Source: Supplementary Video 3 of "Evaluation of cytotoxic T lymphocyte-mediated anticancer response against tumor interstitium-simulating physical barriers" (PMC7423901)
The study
The authors built a microfluidic device with parallel main channels joined by narrow slit channels (2 µm wide, 5 µm high, about 30 µm long), smaller than a T cell. Mouse cytotoxic T cells are placed in one channel and mouse liver cancer cells in the next, to study migration and killing across barriers resembling those around solid tumours.

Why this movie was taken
It belongs to the experiments in which raised syringes put hydrostatic pressure (490, 980 or 1960 Pa; the value used here is not stated) on the cancer-cell channel to imitate high interstitial fluid pressure. The cells are P14 CD8+ T cells, with HEPA1-6.GP33+ cancer cells in the pressurised channel. Phase contrast, no fluorescent marker, 10X objective, one frame every 30 s; clock in hh:mm:ss. This is a small crop around a slit; the T-cell channel is presumably at the top, as in the device schematic. No scale bar.

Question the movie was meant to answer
How do T cells move, and what shapes do they take, near a slit opening when the cancer-cell channel is pressurised?

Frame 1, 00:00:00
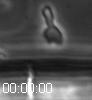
A P14 CD8+ T cell, whose receptor recognises the GP33 peptide that the liver cancer cells present on H-2Db, lies in what is presumably the T-cell channel. It is close to the wall pierced by a slit, which shows as the bright line running away from it. Activated T cells elsewhere crawl in an amoeboid way: Arp2/3-driven actin pushes out a broad front, while myosin II squeezes the rear into a narrow uropod. To enter a 2 µm slit, a cell must also deform its nucleus, usually its stiffest part. Pressure on the cancer-cell side should drive fluid through the slit toward the T cell, opposing entry but perhaps also carrying tumour-derived signals. The experiment asks how the cell moves and reshapes itself under those conditions.

At this moment the T cell is strongly polarised and outside the slit, beside its mouth rather than in line with it. Its bulky body, probably holding the nucleus, faces the wall with a notched edge, and a long, blunt extension joined by a narrower neck points away. I would guess a front near the wall trailing a uropod, but an extension probing away from the wall would look similar; only movement can decide. No cancer cell is recognisable in this crop, so contact or killing cannot be judged.

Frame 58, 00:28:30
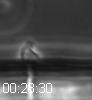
The T cell from the start crawls to the wall, finds the slit and pushes a thin protrusion into it, but its body stays outside. The broad body leads and the stalk trails, so the stalk was a uropod. The cell touches the wall by 00:01:00, then sends a pointed foot along it and over the opening by 00:04:00. A second T cell comes to the wall beside it and leaves along the wall by 00:05:30, without crossing it, so identity is secure.

Between 00:04:00 and 00:05:00 the bright slit line darkens from its mouth to slightly more than one body width past the wall edge. In the study's Supplementary Video 2, T cells inside similar slits darken the line in the same way, while cells merely resting at the mouth do not. Actin has therefore most likely driven a leading edge into the gap. It then stalls: the darkening neither deepens nor fades for the next 23 minutes.

Outside, the cell is tent-shaped over the slit, with a knob-like uropod facing the channel, and its flanks keep shifting. Cytoplasm entering while the body waits fits a nucleus too large or too weakly squeezed to follow; activated T cells lacking myosin IIA can thread cytoplasm through a barrier but often fail to bring the nucleus along (PMC3777879). Opposing pressure could equally hold it back.

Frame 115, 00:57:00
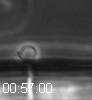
The T cell at the slit keeps its protrusion inside for another 28 minutes while its outer body gives up the tent shape and rounds up. Its channel-facing tip is gone by 00:33:00, leaving a low dome. By 00:57:00 the body is nearly spherical, with only a small point on one flank and a base tapering toward the slit. Cortical myosin tension has probably come to outweigh protrusion and spreading on the wall. The slit stays darkened to the same depth and degree, so the part inside has neither advanced nor withdrawn: rounding outside does not mean letting go.

Other T cells visit without staying. From 00:30:30 one arrives along the wall, crosses over the resident with its broad end leading and its narrow tail behind, and moves on. More follow between 00:36:00 and 00:41:00, some squeezing past or over the resident, and all are gone by 00:47:30. T cells here can still crawl, so the arrest is local to the slit. The darkening never breaks during these contacts, so a cell swap is unlikely. Pressure, nuclear size and adhesion remain possible causes of the stall.

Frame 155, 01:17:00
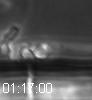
The T cell at the slit keeps reshaping its outer body without moving the part inside. It extends a flank spike at 01:00:30, stretches into a tall dome at 01:03:30, flattens against the wall by 01:07:00, then becomes squarer with a cornered top by 01:10:30. Rounding therefore did not mean lost polarity; actin protrusion and myosin contraction are probably still alternating around a held base. The slit stays darkened to the same depth throughout, so the flattening does not push more cell inward.

T cells in the open channel remain motile, one of them forked at 01:00:30. From about 01:14:00 several arrive along the wall from one side. By 01:16:00 bright, probably thick or overlapping bodies lie against the resident, and by 01:17:00 one lies on its other flank, so it has probably climbed over. An elongated cell reaches toward the wall behind it. Activated T cells elsewhere recruit one another with CCL3 and CCL4 (PMC7669268), and can cluster through LFA-1–ICAM-1; cues carried through the slit or chance could also explain the crowd. The darkened slit shows no break during the overlap, so the resident probably stays the same cell.

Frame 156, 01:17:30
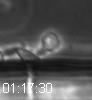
The cluster around the slit rearranges within 30 seconds, and the resident T cell spreads again. The resident goes from a compact, bright dome to a greyer, slanted wedge, with its base reaching farther along the wall and its upper corner drawn toward a neighbour. Lower brightness suggests a thinner cell, so actin-driven spreading has probably gained over cortical tension; a pull from the touching neighbour could also skew it. The part inside the slit keeps the same depth of darkening, so spreading has not become further entry.

On one side, an elongated dark cell now lies low along the wall, touching the resident. If it is the one that reached down before, it moved about a cell length, fast for crawling, so settling or flow may have helped. On the other side, a T cell is now round, with a stubby foot toward the wall beside the resident: an adhesive uropod or a probing front. The earlier bright bodies may have been partly out-of-focus cells rather than thick ones, as the wall stays equally sharp.

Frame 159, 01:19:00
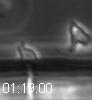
The cluster at the slit breaks up within 90 seconds, leaving the resident T cell alone, its body outside and its protrusion still in the slit. Its two neighbours leave in opposite directions, so a one-way channel current cannot explain both departures; active crawling is more likely, though outflow from the slit could help push them apart.

The rounded neighbour becomes angular, trails its foot behind, swings that foot under the body and then spreads into a broad wedge with a thin rear stalk. This favours an adhesive uropod over a probing front. Actin protrusion probably advances the body while myosin contraction peels the rear free. Covering more than a body width in this time fits fast amoeboid migration.

The resident loses much of its sideways slant as the contacts end, so a neighbour's pull may have contributed to it. It rises into a domed tent with a narrow tip facing the channel, resembling its first half hour. The slit's darkening is the same with and without the crowd: neighbours neither push the protrusion deeper nor pull it out, and crowding is not needed to sustain the hold.

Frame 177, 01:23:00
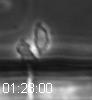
The T cell held in the slit mouth keeps remodelling without advancing, and a new T cell crosses over to its other flank by 01:28:00 (the slit obscures that digit, but the sequence fixes it). The wedge-shaped neighbour has left by 01:22:00. The resident, now alone, leans sideways again, so a neighbour's pull is not needed: uneven protrusion and contraction over an anchored base can probably produce this slant.

The resident stretches toward the visitor near 01:25:00, then becomes squat and cornered as the visitor passes close by at 01:26:30. Contact may have triggered the shortening, though such cycles also occur without visitors. The visitor changes from a broad body to a three-pronged cell, then an upright spindle tapering toward the wall. Competing actin protrusions probably resolved into one axis while it slowed beside the resident; adhesion or turning could explain the slowing. The resident's protrusion darkens the slit to the same depth as before, so none of this reshaping carries it farther in, and the visitor does not enter.

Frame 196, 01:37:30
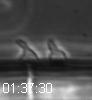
The T cell at the slit restores its tent shape while its protrusion stays in the gap, and a second T cell settles against the wall in much the same posture. From about 01:31:00 the resident draws its channel-facing end into a dark knob, which by 01:37:30 is a long, slanted stalk above a broad base, most likely a uropod formed by myosin contraction. With a front inside the slit and a uropod outside, the cell is polarised as if crossing, yet it makes no headway.

The visitor backs off the wall, stays mostly compact and bright until about 01:34:30, then turns greyer and angular. By 01:37:30 it has a broad base on the wall and a narrow tip. Cortical tension probably gave way to actin-driven spreading and adhesion.

No slit is visible beneath the visitor, so a tent shape alone reflects wall adhesion rather than attempted entry. What sets the resident apart is the darkened slit below it, which the visitor's stretch of wall does not show. Both stalks lean the same way, suggesting shared flow or parallel polarity. The slit's darkening holds steady, so the resident's slimmer profile does not come from cytoplasm moving in.

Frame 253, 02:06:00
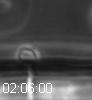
The T cell at the slit slowly loses its stalk and becomes a smooth, low dome, repeating the tent-to-dome change of its first hour. By 01:42:00 the stalk is a short upright knob, by 01:56:30 a small point, and by 02:01:00 it is gone. The uropod has probably been reabsorbed as cortical tension evened out, so outer polarity appears to switch on and off while the part in the slit stays put.

The neighbour that shared the tent shape crawls off along the wall within about two minutes, so wall adhesion alone does not explain the resident's long hold; a front wedged in the slit does. Two more T cells come through without stopping at the slit. One comes down to the wall some way off and has gone by 01:46:30. The other crosses the channel between 01:54:30 and 02:01:00 with its body leading and a narrow uropod trailing.

The dome lowers by 02:06:00 without its base widening. The slit's darkening does not increase with it, so the missing profile is more likely spreading in depth than cytoplasm moving into the gap.

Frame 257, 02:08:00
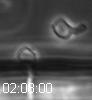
A new T cell crawls into the open channel and shows its polarity through movement: the bulky body leads, and a narrow stalk ending in a dark knob trails as a uropod. From 02:07:00 to 02:07:30 it pushes a thin, pointed tip ahead. By 02:08:00 the front is broad and smooth and lies beyond the tip's former position, so the body has probably flowed into or past that protrusion. Actin probably drives the front while myosin contraction squeezes the rear. Its front advances nearly two body widths in 90 seconds, typical of fast amoeboid migration, though flow could assist. In the open, a leading protrusion is thus filled by the body within a minute; at the slit, the resident's has waited two hours.

The T cell at the slit sharpens from a rounded dome to a slightly peaked one, without regrowing a stalk. The newcomer has not touched it, so contact is not needed for this slight reshaping. Its protrusion still darkens the slit mouth to the same depth, while the body remains outside.

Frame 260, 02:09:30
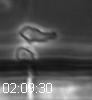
The newcomer T cell keeps crawling along the channel in repeated bursts of protrusion, bringing its front level with the resident at the slit. At 02:08:30 it is broad, angular and greyer, probably thinner and spread by actin; by 02:09:00 it is rounder and brighter, with a fine tip ahead. At 02:09:30 the front has advanced past that tip's position, so the body has probably filled the protrusion, as it seemed to after 02:07:30. The rear knob keeps pace for the first minute, then slows while the front advances, stretching the cell. Adhesion probably holds the uropod until myosin contraction can pull it in; simple drift would not readily explain this.

The resident's peak shifts sideways, mainly after 02:08:30, steepening one flank. The approaching cell could influence this lean, but the resident has leaned while alone. The newcomer's small corner points toward it, though merged halos hide any contact. The resident's protrusion stays in the slit at the same depth, and the newcomer does not enter.

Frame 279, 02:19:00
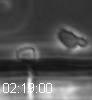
The newcomer T cell crawls past the resident without stopping and is largely out of view by 02:11:00, its narrow rear trailing. Any contact was therefore too brief or weak to arrest it. The resident's lean persists after the visitor has gone, so the visitor is not needed to sustain it.

The resident then spreads a low foot along the wall, just past the slit, by 02:12:30. By 02:14:00 one long flank slopes down to it while the bulk overhangs the opposite side. Actin may be probing the wall there, or the body may be pulling away from an adhesion near the slit. From 02:16:00 the foot withdraws; the top flattens by 02:17:30 and its corner shifts to the other side by 02:19:00. Myosin contraction probably draws in one side before protrusion shifts to the other. The slit's darkening does not follow these swings, so the protrusion inside pins the base while the outer cell searches either side of the opening.

Another T cell appears between 02:17:30 and 02:19:00, its broad body facing the resident and a narrow lobe behind, probably a uropod.

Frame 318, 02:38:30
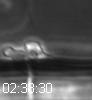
The T cell at the slit draws in its footing until it hangs from a narrow attachment at the opening. It narrows into a taller dome by 02:22:00, then becomes a tilted oval by 02:25:30, with one flank lifted off the wall and the base tapering toward the slit through 02:29:00. Myosin contraction has probably peeled off the broader adhesions. The slit stays darkened to the same depth, so what still holds the cell is most likely the protrusion wedged inside it. The body leans again by 02:32:00 and is rounder by 02:35:00.

T cells then converge on it from both sides. One comes along the wall from 02:34:00, its compact bright body leading and a thin tail behind; a second appears on the opposite side at 02:36:30. By 02:37:00 both touch the resident. At 02:38:30 a bright mass covers the slit, with a foot on the wall on one side and a band leading to a rounded lobe on the other. The newcomers have probably climbed over or around the resident. The darkening never breaks, so the resident has probably not been displaced.

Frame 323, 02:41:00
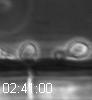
The crowd over the slit resolves into three T cells: the two visitors leave in opposite directions along the wall and one cell stays at the opening. One visitor has its domed front beyond the slit by 02:39:30, and by 02:40:00 its knob-like uropod has cleared the slit cell too. With its rear pointing back at the slit cell, it has probably climbed over or squeezed around that cell from the other side. The lobe and band at 02:38:30 were probably its stretched rear. Its knob then closes on the body, which rounds and brightens by 02:41:00, consistent with myosin contraction pulling in the rear.

The other visitor leaves a thin, tapering trail near the slit cell, probably a rear still adhering to the wall. The two have thus probably exchanged sides, though each could instead have turned back.

The slit cell is a tilted oval at 02:39:30, perhaps dragged or pressed by its neighbour, and an upright dome once they separate. The slit stays darkened without a break, so the protrusion has survived the crowding, and a swap would need a replacement inside 30 seconds.

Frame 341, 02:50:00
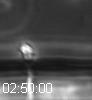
The T cell at the slit keeps its hold after the other two leave, then abruptly contracts onto a narrow base at the opening. Both neighbours are out of view by 02:44:00; one trails a round uropod that keeps following its body, as expected of a crawling cell.

Alone, the slit cell leans by 02:44:00, becomes squat with one sloping flank by 02:45:30, and settles into a low, smooth dome by 02:48:30. Uneven protrusion and contraction thus continue without contact.

Within the next 90 seconds it turns narrow, bright and tilted, tapering to the slit mouth. The brightness suggests a thicker, more compact body, so myosin contraction has probably peeled its flanks from the wall. This resembles the narrow-footed phase near 02:25:30, and again the protrusion in the slit is what keeps it there. The slit's darkening does not grow as the profile shrinks, so the cell is not moving inward; cell shrinkage from stress remains possible.

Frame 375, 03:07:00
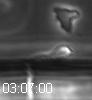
The T cell at the slit begins to pull against its own protrusion after another T cell climbs over it. The visitor touches it by 02:53:30, overlies it at 02:54:30 and leaves on the far side, stalk trailing, by 02:55:30. The resident is then a small bright cap, and soon a bright, compact body just to one side of the opening. As it shifts, the darkened slit pales by about a quarter, so the cell has not shrunk by pushing inward; the part inside has probably thinned. Cortical contraction could explain the compact body, with or without stress from the encounter.

By 03:00:30 the body is stretched along the wall and the slit is palest. It then swings back over the opening, broad and angular at 03:01:30 and a bright sphere at 03:04:00, and the darkening recovers. By 03:07:00 the body lies more than two body widths along the wall, its thin tail tapering back almost to the slit mouth, and the slit pales again. The slit never clears, so this is one tethered cell being stretched, not a departure. A three-cornered T cell is in the channel at 03:07:00.

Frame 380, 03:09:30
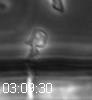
The T cell has not let go of the slit: its body lifts off the wall and returns toward the opening. Until 03:09:00 the thin tail still reaches the slit mouth, while the body rounds, flickers in sharpness and brightness, probably moving in depth, and keeps a short foot on the wall. By 03:09:30 the body stands well above the wall near the slit on a narrow neck, with a small spur on one flank.

While the tail is stretched, the slit stays darkened but pale; as the body comes back, the darkening strengthens again. The tail therefore continues into the slit as a protrusion that thins under pull and refills on release, which favours a tethered rear over a detached, re-spread cell. Myosin contraction probably shortens the tail once the outer footing peels away. Outflow through the slit could also lift a loosely held body, though no flow is visible.

The three-cornered T cell becomes ragged, then crawls away from the wall, its former point withdrawing behind it as a tapering rear.

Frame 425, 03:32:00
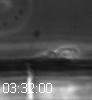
The T cell now behaves like a tethered crawler: its body pulls away in changing directions while its former front stays wedged in the slit as an anchored rear. It is a tilted oval on a short foot at 03:13:00, a balloon on a stalk by 03:17:00, and by 03:21:00 a forked front on a thin tail, about three rounded-body widths long. It recoils by 03:22:30, stretches upright until its front leaves the view at 03:25:30, then snaps back to the wall by 03:27:00. Another T cell passes at a distance around 03:16:30 without crossing it.

The slit answers each pull: its darkening weakens to little more than half when the cell is most stretched and recovers when the body returns, yet never disappears, and its inner end stays in place. Cytoplasm is probably drawn out of the neck while the tip holds, by wedging or adhesion. Actin protrusion probably stretches the tether, then myosin contraction and membrane tension recoil it. Steady outflow alone would not pull the body back.

The broad end faces the channel, so the cell has reversed the polarity of its first half hour. By 03:32:00 it lies low along the wall again, still tethered.

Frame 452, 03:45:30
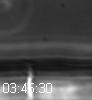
The T cell finally pulls its protrusion out of the slit and crawls away along the wall, after a hold of about three and a half hours. Until 03:35:30 its tapering rear still runs back toward the opening and the slit stays darkened, though weakly. Meanwhile the front gathers into a rounded, bright, probably thicker body that advances along the wall. Between 03:35:30 and 03:36:00 the slit regains its full brightness along the whole occupied stretch at once, and the rear lies clear of the opening. By 03:37:30 the whole cell has left the view. Myosin contraction at the rear, with loss of any integrin adhesion, probably freed the tether; outflow could have helped, but the sustained front-to-tail polarity favours active crawling.

That the slit clears in the very interval when the tail lets go confirms that part of this cell was inside it. Release within 30 seconds is more like a plug slipping out than a slow withdrawal, and no remnant is left. No T cell replaces the resident by 03:45:30. The episode is a partial entry that stalled and was abandoned; pressure cannot be singled out as the cause.

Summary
P14 T cells crawl by coupling actin-driven protrusion at a broad front to myosin contraction of a narrow rear, the uropod. One T cell, body first, reached the wall by 00:01:00 and pushed a thin protrusion into the slit between 00:04:00 and 00:05:00, seen as darkening of the bright slit line to slightly more than one body width past the wall edge. There it stalled for about three and a half hours. Its outer body alternated between a tent with a uropod (to 00:24:00, again at 01:37:30), a smooth dome (00:57:00, 02:06:00) and a compact body on a narrow foot (02:25:30, 02:50:00), while the part inside did not advance. Neighbours gathered, climbed over it and left (00:32:00 to 00:41:00, 01:17:00, 02:38:30, 02:54:30) without dislodging it. From about 02:55:00 the cell pulled away and recoiled repeatedly on a thin tether, and the slit paled with each stretch. The protrusion came out between 03:35:30 and 03:36:00 and the cell crawled off, out of view by 03:37:30. It entered partly but never crossed.

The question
The movie answers this partly. Near the slit, T cells crawl with a broad leading body and trailing uropod, and pass by or pause (02:08:00, 02:41:00). At the opening, one cell inserts a protrusion but not its body, and its shape outside cycles through tent, dome, tilted oval and tethered balloon (01:19:00, 02:08:00, 02:50:00, 03:17:00). It leaves by reversing polarity and pulling out. In the study's Supplementary Video 2, T cells darken similar slits in the same way but cross them in roughly 3 to 19 minutes, so the slit size alone does not always stop them; the pressure in that movie is not known here. This movie cannot show that pressure caused the stall: it has no matched unpressurised comparison, visible flow or stated pressure, and it follows one cell in one slit. Nuclear stiffness, adhesion or tumour-derived cues remain alternatives, and no cancer cell is recognisable.

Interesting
First, cytoplasm entered within a minute but the body waited for hours. Activated T cells without myosin IIA also thread cytoplasm through barriers and fail to bring the nucleus along (PMC3777879), so a nucleus held back, or force cancelled by pressure, could explain it. I am confident of the partial entry, because the slit darkened as the cell arrived and cleared as it let go, but not of the cause. Imaging labelled nuclei with and without pressure could test it.

Second, the front became the anchor. The protrusion that led into the slit later served as the rear of a cell crawling the other way, thinning when pulled and refilling on recoil (03:07:00 to 03:28:00). Wedging or integrin adhesion could hold its tip. Confidence in the tether and the reversal is high, since the slit was never empty between frames, which also argues against a cell swap. F-actin and myosin reporters and LFA-1 blockade could test the mechanism.

Third, T cells gathered around the occupied slit, then left in opposite directions. Cytotoxic T cells elsewhere recruit one another through CCL3 and CCL4 acting on CCR5 (PMC7669268), but confidence is low with so few visits. Comparing visits to occupied and empty slits, with CCR5 blockade and without cancer cells, would separate attraction from chance.

